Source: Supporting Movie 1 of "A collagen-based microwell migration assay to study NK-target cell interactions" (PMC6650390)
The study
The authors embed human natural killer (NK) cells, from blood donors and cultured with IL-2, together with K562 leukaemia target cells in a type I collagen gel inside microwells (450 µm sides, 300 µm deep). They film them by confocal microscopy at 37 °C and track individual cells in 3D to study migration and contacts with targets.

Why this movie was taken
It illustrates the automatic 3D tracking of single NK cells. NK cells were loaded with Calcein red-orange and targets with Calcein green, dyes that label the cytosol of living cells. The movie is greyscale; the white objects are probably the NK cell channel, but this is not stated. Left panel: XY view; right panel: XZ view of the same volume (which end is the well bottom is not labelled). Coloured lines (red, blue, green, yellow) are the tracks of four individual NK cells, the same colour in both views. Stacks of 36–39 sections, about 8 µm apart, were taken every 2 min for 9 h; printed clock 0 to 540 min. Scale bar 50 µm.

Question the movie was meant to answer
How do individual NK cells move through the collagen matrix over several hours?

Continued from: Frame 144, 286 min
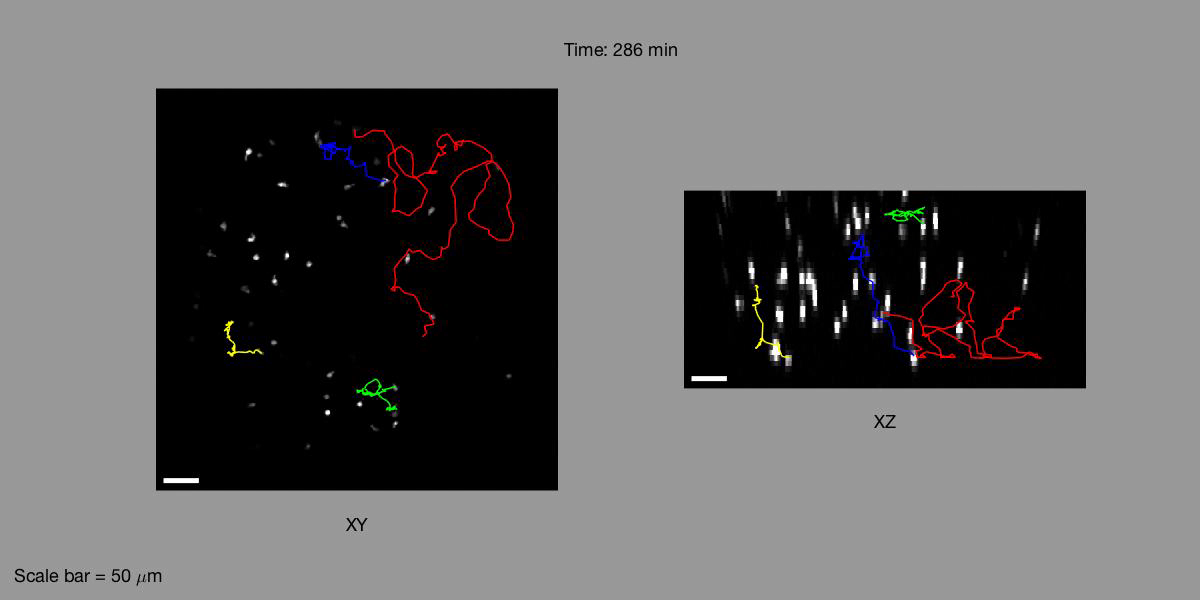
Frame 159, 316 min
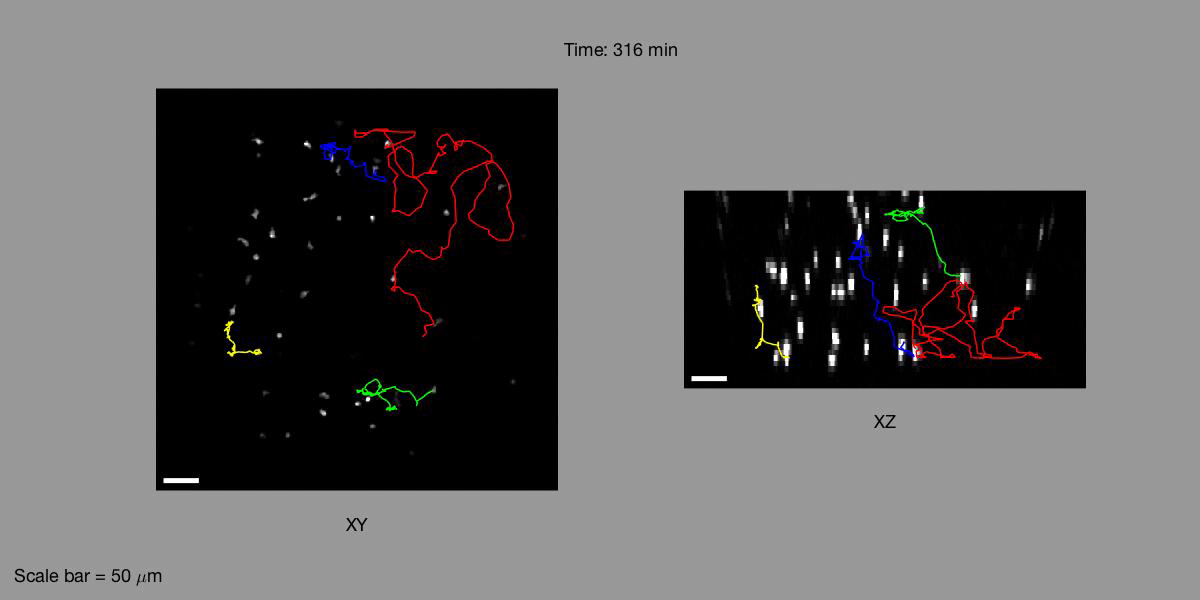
The green-track NK cell finally makes a long journey after almost five hours of mostly local wiggling, so all four tracked cells have now moved far in at least one bout. It dives about 55 µm between 292 and 298 min, the steepest 2 min at some 17 µm/min, then slows, ending roughly 75 µm below its previous level after crawling 30–40 µm sideways. In XY one cell stays under the track throughout, with no close neighbour to be mistaken for it, so an identity swap is unlikely. A newly stable actin-rich front, or sudden release from a tight pore or unseen target, could drive such a fast drop.

The red-track cell doubles back and descends about 50 µm, coming within about 20 µm of its deep level by 316 min at its usual 5 µm/min. It zigzags near the blue cell's depth, but they remain probably 30–50 µm apart in XY, so contact is unlikely. The blue cell rests at the deep level until about 300 min. It then turns back some 20 µm across the gel and rises about 20 µm, so the limit does not hold it either. Yellow hardly moves.

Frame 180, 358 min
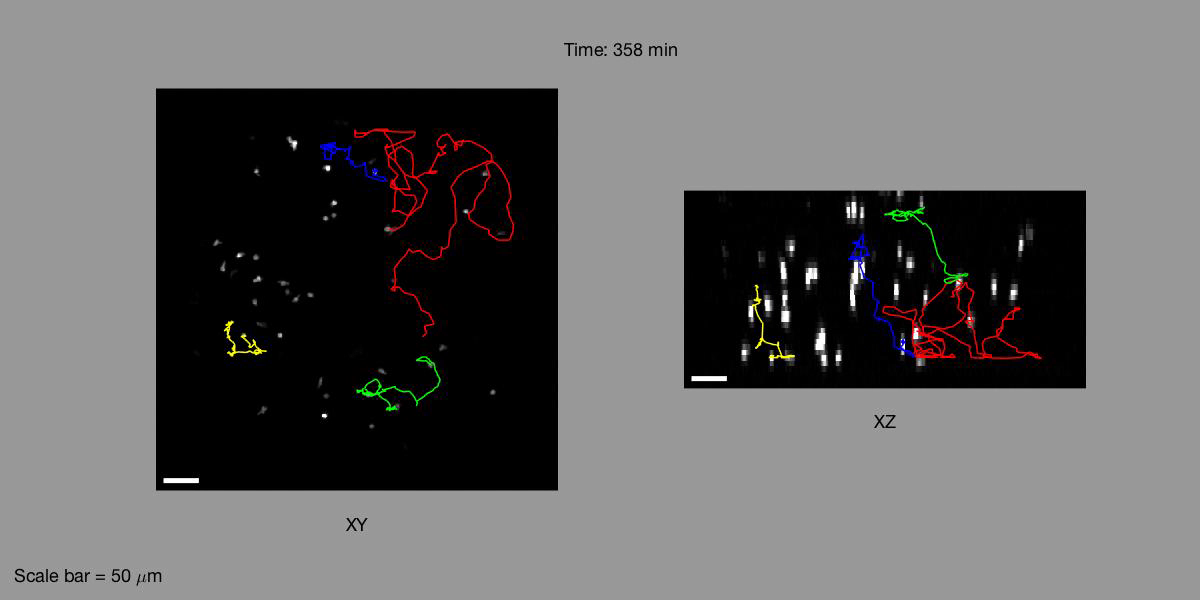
The NK cells' sustained crawling does not require the deep boundary. The green-track cell sits some 100 µm above that level, yet it extends its journey by about 60 µm between roughly 324 and 344 min. It moves near 3 µm/min in a smooth arc at almost constant depth, then slows into a hairpin. Holding one level is therefore weaker evidence for a floor than I suggested.

The red-track cell drops the last 20 µm to its deep level by about 330 min and searches along it until about 344 min. It then climbs roughly 30 µm by 358 min, near 5 µm/min overall. The yellow cell doubles back about 30 µm along the same level, mostly after 332 min, while blue shuttles within about 15 µm slightly above it.

Two untracked cells converge, meet by 344 min and remain together at 358 min. They adjoin in both XY and XZ, making this the longest well-supported contact so far. It may be NK–NK adhesion or attraction to one unseen target; no killing can be inferred without the target channel.

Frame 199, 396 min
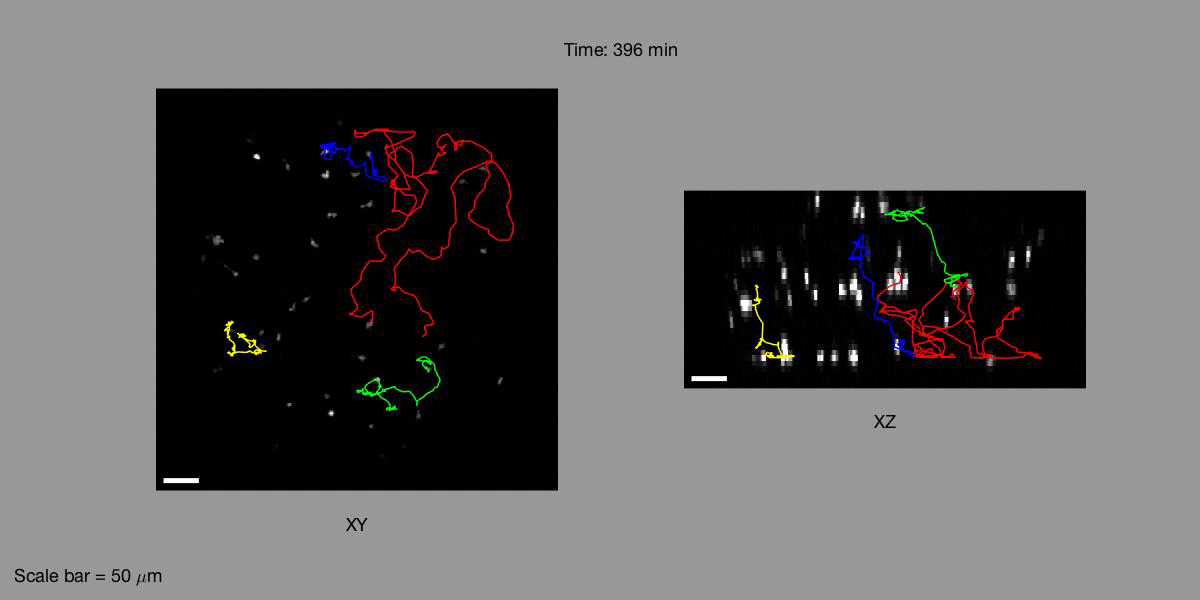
The red-track NK cell leaves its deep level and crawls through mid-depth gel without an obvious rest. It covers roughly 240 µm in 38 min, about 6 µm/min, while climbing some 80 µm, then hooks and is still climbing at 396 min. About 2 mm of crawling has brought it back within roughly 80 µm of its XY origin, some 35 µm above its starting depth. That suits repeated turning without a lasting directional cue, as in a random search, though one return cannot exclude local attraction.

By 396 min, six or so cells, including yellow and, some 20 µm higher, blue, line up near the deep limit, and none lies clearly below it. A floor or interface that gathers cells now seems likelier than scattered dense collagen. Yellow and blue only shuttle there within about 20–25 µm, and green barely leaves its hairpin.

The untracked pair appears to separate by about 370 min, favouring a brief contact over stable adhesion, although identities are uncertain without tracks.

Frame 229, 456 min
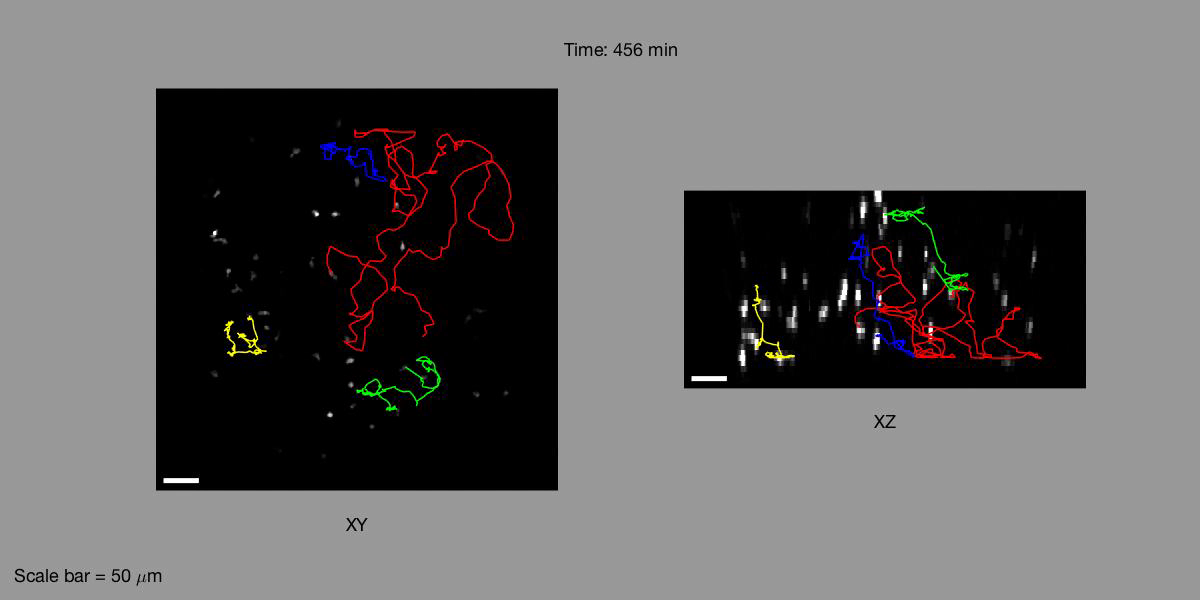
The deep limit holds NK cells only temporarily: by 416 min several of the cells lined up there already sit higher, and by 456 min most of that row has dispersed. I earlier suggested that the limit gathers cells, but turnover fits a boundary better, one that cells reach, follow and leave. Still, none lies clearly below it.

The red-track cell climbs about 35 µm soon after 396 min, then loops over and descends some 110 µm by 456 min, still about 40 µm above the limit. From about 436 min it heads toward the crowded side at 6–7 µm/min, entering gel it had not sampled. Its front probably repolarises spontaneously or around local fibres, though an unseen target could also attract it.

Yellow makes another burst of roughly 40 µm along the deep level, mostly at 424–432 min, and blue one of about 35 µm after 418 min, partly doubling back. The green cell curls some 40 µm beside its hairpin between 418 and 440 min, then rests. At 456 min its line leaps nearly 40 µm in one step to an untracked neighbour that had been moving there separately, while a cell remains at the old site. The tracker has almost certainly swapped cells.

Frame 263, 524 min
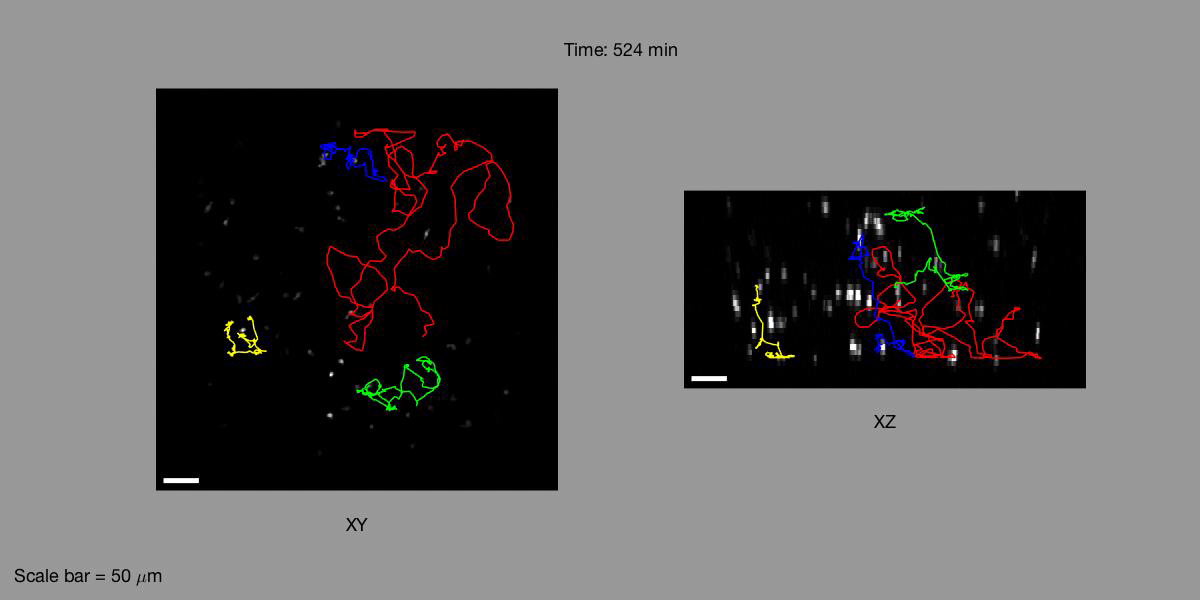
The red-track NK cell takes its last visible steps early in the interval and then arrests. By about 468 min it curls back through a loop of about 90 µm, near 8 µm/min and well above the deep limit. A cell then stays under the end of its track in both views at a site empty before, so this is its longest rest and not merely a lost track. It keeps calcein, though its signal falls by roughly a third or more by 524 min. It may be held by an unseen target, stuck or unpolarised; nothing here shows which.

The cell now carrying the green track, almost certainly a different one from before, goes from rest to travel. It lingers until about 478 min, shifts some 30 µm while rising, then crawls about 90 µm by 524 min, near 3 µm/min, descending roughly 35 µm. Its actin-rich front has probably restabilised.

Blue shuttles within 20–25 µm near the deep level, including a step at 484–492 min, so its rest is not complete. Yellow's track adds nothing. Many cells still retain calcein, so widespread death does not explain these rests.

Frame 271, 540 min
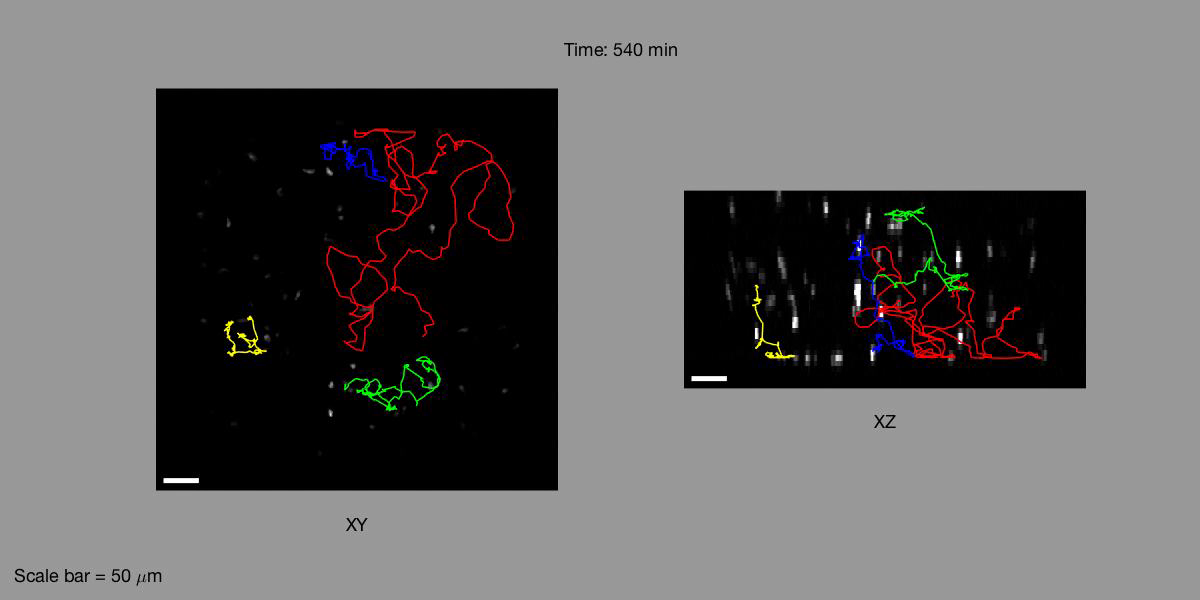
Movement continues to the end of the nine hours. The cell now carrying the green track crawls another 40 µm or so in 16 min, between 2 and 3 µm/min, rising about 15 µm. Its actin-rich front has probably held one main direction, although it advances in steps, perhaps as its nucleus clears successive pores. The blue cell also moves again, about 20 µm between 524 and 534 min near the deep level, and a cell arrives under its new track end, so its motor machinery still works.

The red track has not grown for about 70 min, yet a cell remains under its end in both views, dimmer than when it arrived. That favours true arrest over a lost track, with dye loss, bleaching or failing health as possible reasons for the dimming. Yellow also adds nothing, and no separate cell is clear at its end in XY, so its track may have ended.

Around six cells again lie near the deep limit and none clearly below it, supporting a boundary that cells repeatedly reach. Calcein persists in many cells, so much of the population remains viable. Across the movie, the tracked cells search by intermittent crawling with frequent turns; targets remain unseen, so what stops or steers them is unresolved.

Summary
Human NK cells crawl through a type I collagen gel in bouts, probably by amoeboid movement: an actin-rich front enters the pores, and myosin contraction pulls the nucleus and rear through. Their search depends on how often a cell moves, how long it holds one direction and how it turns.

The red-track cell searches almost without rest until about 468 min, usually near 5 µm/min, then stays at one spot for the last 70 min. It loops through depth and ends within about 90 µm of its XY origin after roughly 2.5 mm of path. The others alternate arrest with travel: yellow descends at 190–204 min, blue at 270–286 min, and green begins a long journey after 286 min, resting by about 440 min. From 456 min the green line almost certainly follows another cell, which is still moving at 540 min. Cells repeatedly reach one deep level, follow it and often leave, suggesting a boundary that steers without trapping. Many cells retain calcein at 540 min, though more dimly, perhaps through bleaching or dye leakage. Targets stay unseen, so the movie cannot show what causes the pauses, nor any killing.

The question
The movie answers partly. Individual NK cells move by intermittent crawling in three dimensions, with frequent turns and very different proportions of rest; IL-2-activated NK cells in gel-free microwells also alternate between arrest and directed movement (PMC3945532). At 156 min, red's long loops contrast with the small tracks of the others. The 242 min frame adds blue's and yellow's descents, 358 min adds green's journey, and 540 min shows how little net distance red's long path produced. XZ reveals movement that XY alone would hide.

Four tracks cannot represent the population, and how they were chosen is not stated. The green swap, other possible swaps, yellow's silent track end and missing targets leave rest times, steering cues and contact behaviour unresolved.

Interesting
First, cells share a deep limit throughout, with almost none below it. Red, yellow and blue level out within about 5 µm of the same depth across some 400 µm of the well, which suits a flat well floor better than an uneven gel interface. I am fairly confident of the limit, less so of its nature, since the floor is not marked. Collagen reflection imaging with a labelled well bottom would show it.

Second, tracked cells rest for hours, then often crawl at several µm/min, while red does the reverse and arrests after hours of searching. NK cells may switch between arrested and motile states, but tight pores or unseen targets could also hold them. Confidence is moderate. An actin reporter, with and without targets and in gels of different pore size, would separate these.

Third, blue, yellow and green all move deeper than they began, green before its swap, and the initially crowded upper zone grows sparser as the median depth of the signal shifts from about 90 to 150 µm. This could be directed descent, spreading from a crowded zone or gel compaction. Confidence is low because dye also dims. Beads in the gel, a bleach-resistant label and inverted wells would test it.

